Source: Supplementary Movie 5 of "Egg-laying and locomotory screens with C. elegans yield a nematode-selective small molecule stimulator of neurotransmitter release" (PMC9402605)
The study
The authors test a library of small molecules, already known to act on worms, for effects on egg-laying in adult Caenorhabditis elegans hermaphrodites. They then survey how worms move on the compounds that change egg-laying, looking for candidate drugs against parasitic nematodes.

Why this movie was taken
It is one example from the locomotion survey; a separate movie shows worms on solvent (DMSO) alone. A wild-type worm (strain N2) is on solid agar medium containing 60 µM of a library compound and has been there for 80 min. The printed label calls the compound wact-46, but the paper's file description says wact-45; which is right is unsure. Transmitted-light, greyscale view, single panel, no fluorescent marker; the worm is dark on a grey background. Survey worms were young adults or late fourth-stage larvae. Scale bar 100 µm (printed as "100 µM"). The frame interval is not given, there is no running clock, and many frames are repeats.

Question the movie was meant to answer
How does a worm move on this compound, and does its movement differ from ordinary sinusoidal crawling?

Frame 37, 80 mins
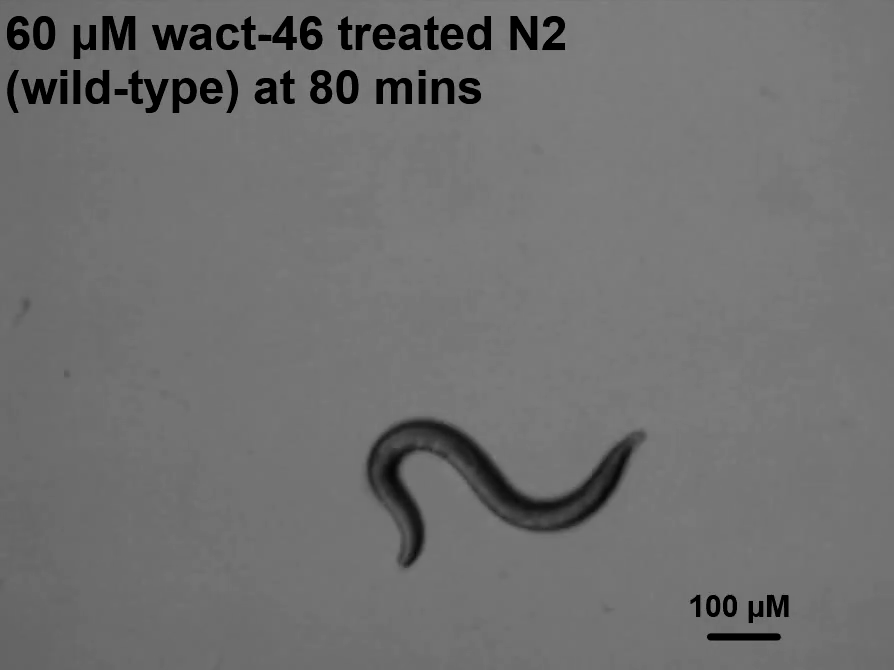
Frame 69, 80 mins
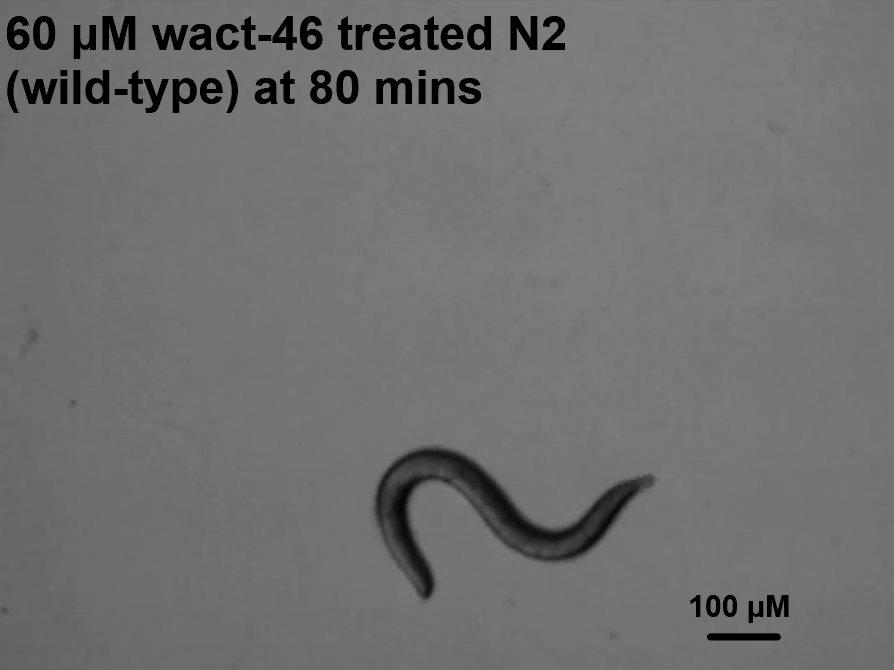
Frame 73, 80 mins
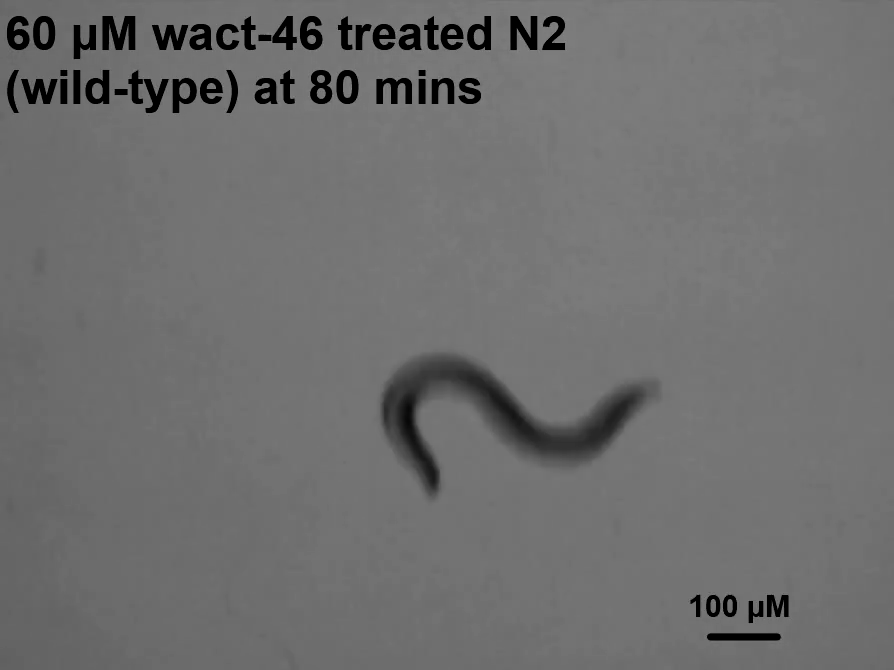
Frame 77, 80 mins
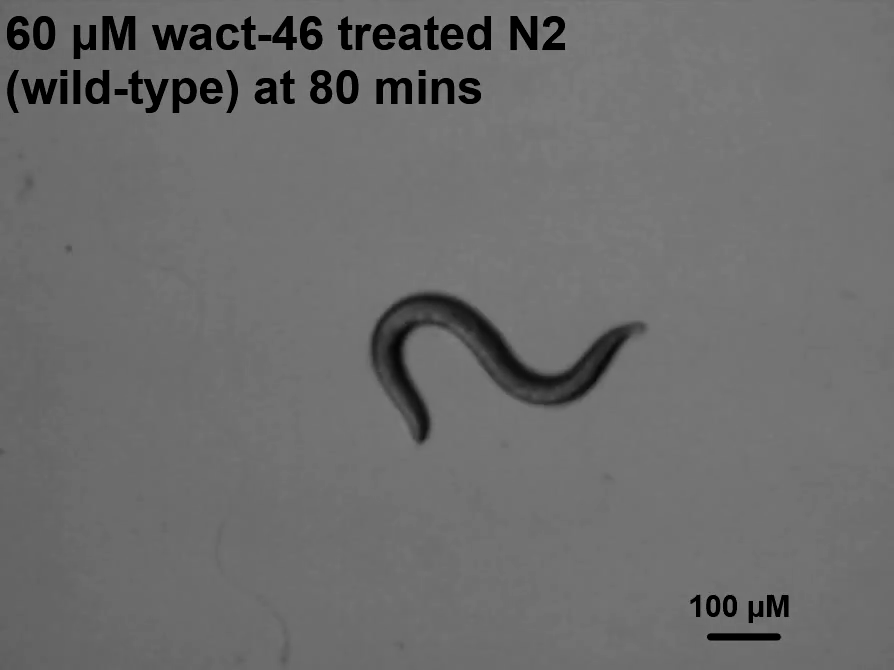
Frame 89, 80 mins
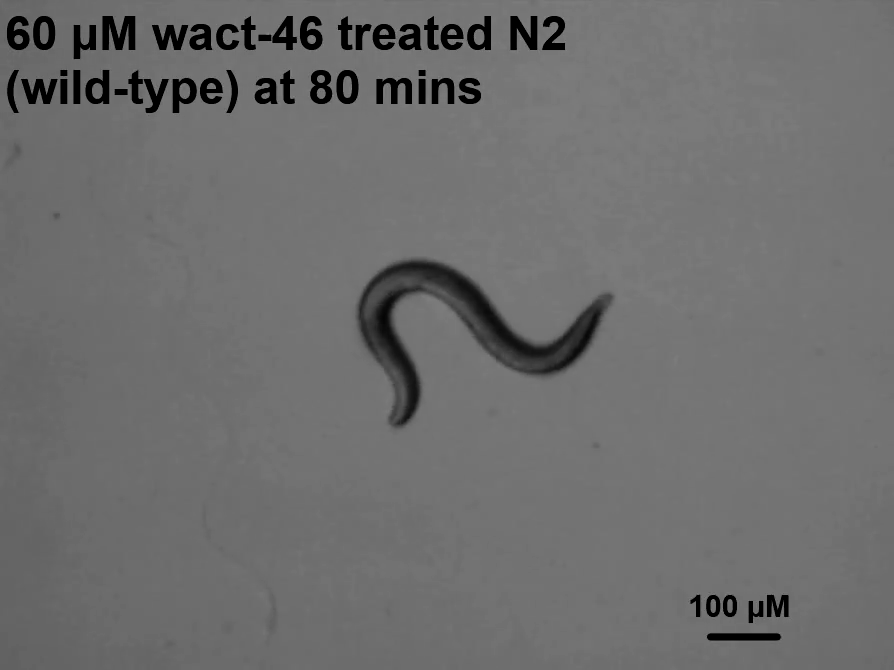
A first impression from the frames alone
Reversals repeatedly interrupt the same step of the cycle: the head's counterbend opposite the standing anterior bend. The head builds a hook to the same side (opposite the deep bend behind it) near frames 52-69, 104-129, 312, 416 and 519. In several of these cases (notes 3, 9 and 10) the body then backs and the hook is lost, while the old bend stays nearly fixed on the agar. The animal returns to nearly the same posture and tries again; by frames 675-717 a hook to that side finally survives and moves behind the head. Reversals may therefore be gated by the phase of the head bend, with the hand-over of a half-wave from neck to body as the weak step, and not be random in time. Possible causes are neck stretch feedback that triggers backing drive, or weak excitation of the anterior motor neurons on one side. A plain alternative is geometric: every short reversal along the same groove replays the same phase, and any forward surge makes a hook. Around frames 1246-1298 a hook to the other side is lost during backing, so a fixed dorsal or ventral defect is not established.

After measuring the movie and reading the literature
Drugged worm keeps losing neck bend while backing
In one drug-treated worm, most new neck bends were undone during short backward slips instead of travelling down the body, but the slips did not start at one preferred stage of the body's bending wave, and whether the drug causes this is untested.

The tests that would show a drug effect could not be run: there is one treated worm, no spontaneous reversal in the tracked solvent worm, and no time base. What follows describes one animal.

A crawling worm makes a bend at the head and hands it back along the body. I tracked the midline in every kept frame, fixed head identity by the blunt end and corrected early stage movement. In this worm the hand-over often fails: 8 of 11 separately resolved neck bends are lost before 55% of the body, against 0 of 5 in one solvent worm. Between frames 177 and 565 four bends on the same side are lost while the deep bend behind stays nearly in place, as the first reader saw.

All 8 losses fall inside one of 11 backward slips, which fill about 37% of frames (p 0.004-0.015). A stricter curvature cut-off gives 4 of 6, and only 7 of the 11 slips contain a loss. So losses tend to occur in slips; slips do not always cost a bend.

Details need correcting. The slip near 109 is trivial. At 393-461 the hook deepens after backing begins. Two opposite-side bends are lost too, and the 'surviving' bend of 637-829 fades near 43%.

The proposed cause, reversal gated by the phase of the bend being handed over, came out against: 11 onsets are spread over anterior and whole-body phase as chance predicts (p 0.42, 0.48), and the early same-side excess, 4 of 5, has p 0.14. An excess at one phase of the faster head swing (p 0.002) is confined to about one kept frame around onset, is not significant at the 0.03 cut-off (p 0.13), and was one of many measures.

Sliding back in a groove is not enough either. In 7 of 11 reversals no backward shift of up to 19% reproduces the neck well; at 321-341 the body retreats 4% of its length while the neck bend vanishes. In the other 4 a shift does fit. Local unbending is inferred from shape only. In one prodded solvent reversal the wave runs through the neck, judged by eye.

Figure 2 lists wact-46 as jerky-Unc, supporting the printed label; the text and supplements read measure none of this. The nearest opened paper, PMC7014571, describes head-casts that end before mid-body, and none during reversals. Here head curvature changes as fast in reverse as forward, but with fewer turning points, so the contrast is weak. I call this a new case of a known kind.

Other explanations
1. Reversals gated by body-wave phase (the reader's idea), about 8%. Test needed: onset phase against random phase. It came out against: 11 onsets, concentration over anterior and whole-body phase R 0.22 and 0.19 against null 0.20 and 0.19, p 0.42 and 0.48; neck sign in the five before 717 is 4 of 5 against 46% of time, p 0.14. A weak gate cannot be excluded with 11 events, and the same test in solvent worms could not be run.
2. Reversals locked to the fast head swing, about 12%. For: R 0.59, p 0.002 (11 events); head curvature rising in 10 of 11 one kept frame before onset, p 0.002. Against: 8 of 11 at onset (p 0.08) and 5 of 11 two kept frames before (p 0.64); at the 0.03 L cut-off p 0.13 (9 events), at 0.015 L p 0.05; many measures tried; smoothing blurs onset by about one kept frame. Comparing neck and head curvature in a check, the change agrees with passive headward passage in 7 of 11, disagrees in 2 (525, 1429), unclear in 2.
3. Pure groove replay, about 20% as the whole account. It explains the repeated body posture; larger shifts fit the neck at 53 and 177 (1.3, 2.7). It fails at 321 and 525.
4. One-sided dorsal or ventral defect: not supported; 2 opposite-side lobes are lost and same-side lobes survive after the cut. Dorsal and ventral were not identified.
5. Stage motion, cut or duplicate frames: rejected for events after 129.

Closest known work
Nearest, opened: PMC7014571. Head-started bends either reach the tail or end before mid-body as head-casts; casts start at limited body-wave phases, are biased by the previous bend and are commoner in slow cycles. Same: short-lived anterior bends beside a persisting body bend. Different: those worms were not on this compound, they show no casts in reversals, and bends cut short by a reversal were left unclassified. What is left as new is small: one treated worm in which most neck bends end during backing slips.
PMC8560089, opened by keyword only: no reversal-onset test in the passages returned.
PMC4562599, abstract only: LGC-55 relaxes the head in escape; different situation.
PMC2694797, abstract only: uncoordinated innexin mutants; not compared.

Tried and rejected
Phase locking to whole-body and anterior wave: no excess. Neck sign in early reversals: not significant at any of four reversal cut-offs. Head opposite mid-body at onset, 5 of 5 before 717: p 0.11-0.17; 6 of 6 before the cut at 0.03 L: p 0.04-0.07, lost at 0.02 L (6 of 7, p 0.15-0.18) and 0.015 L (6 of 8, p 0.31-0.38). Correlation of speed with head or neck curvature at most |r| 0.24. Lobe ended by the cut at 993 dropped. Not possible: rates in seconds, dorsal/ventral identity, calcium, solvent onset-phase test.

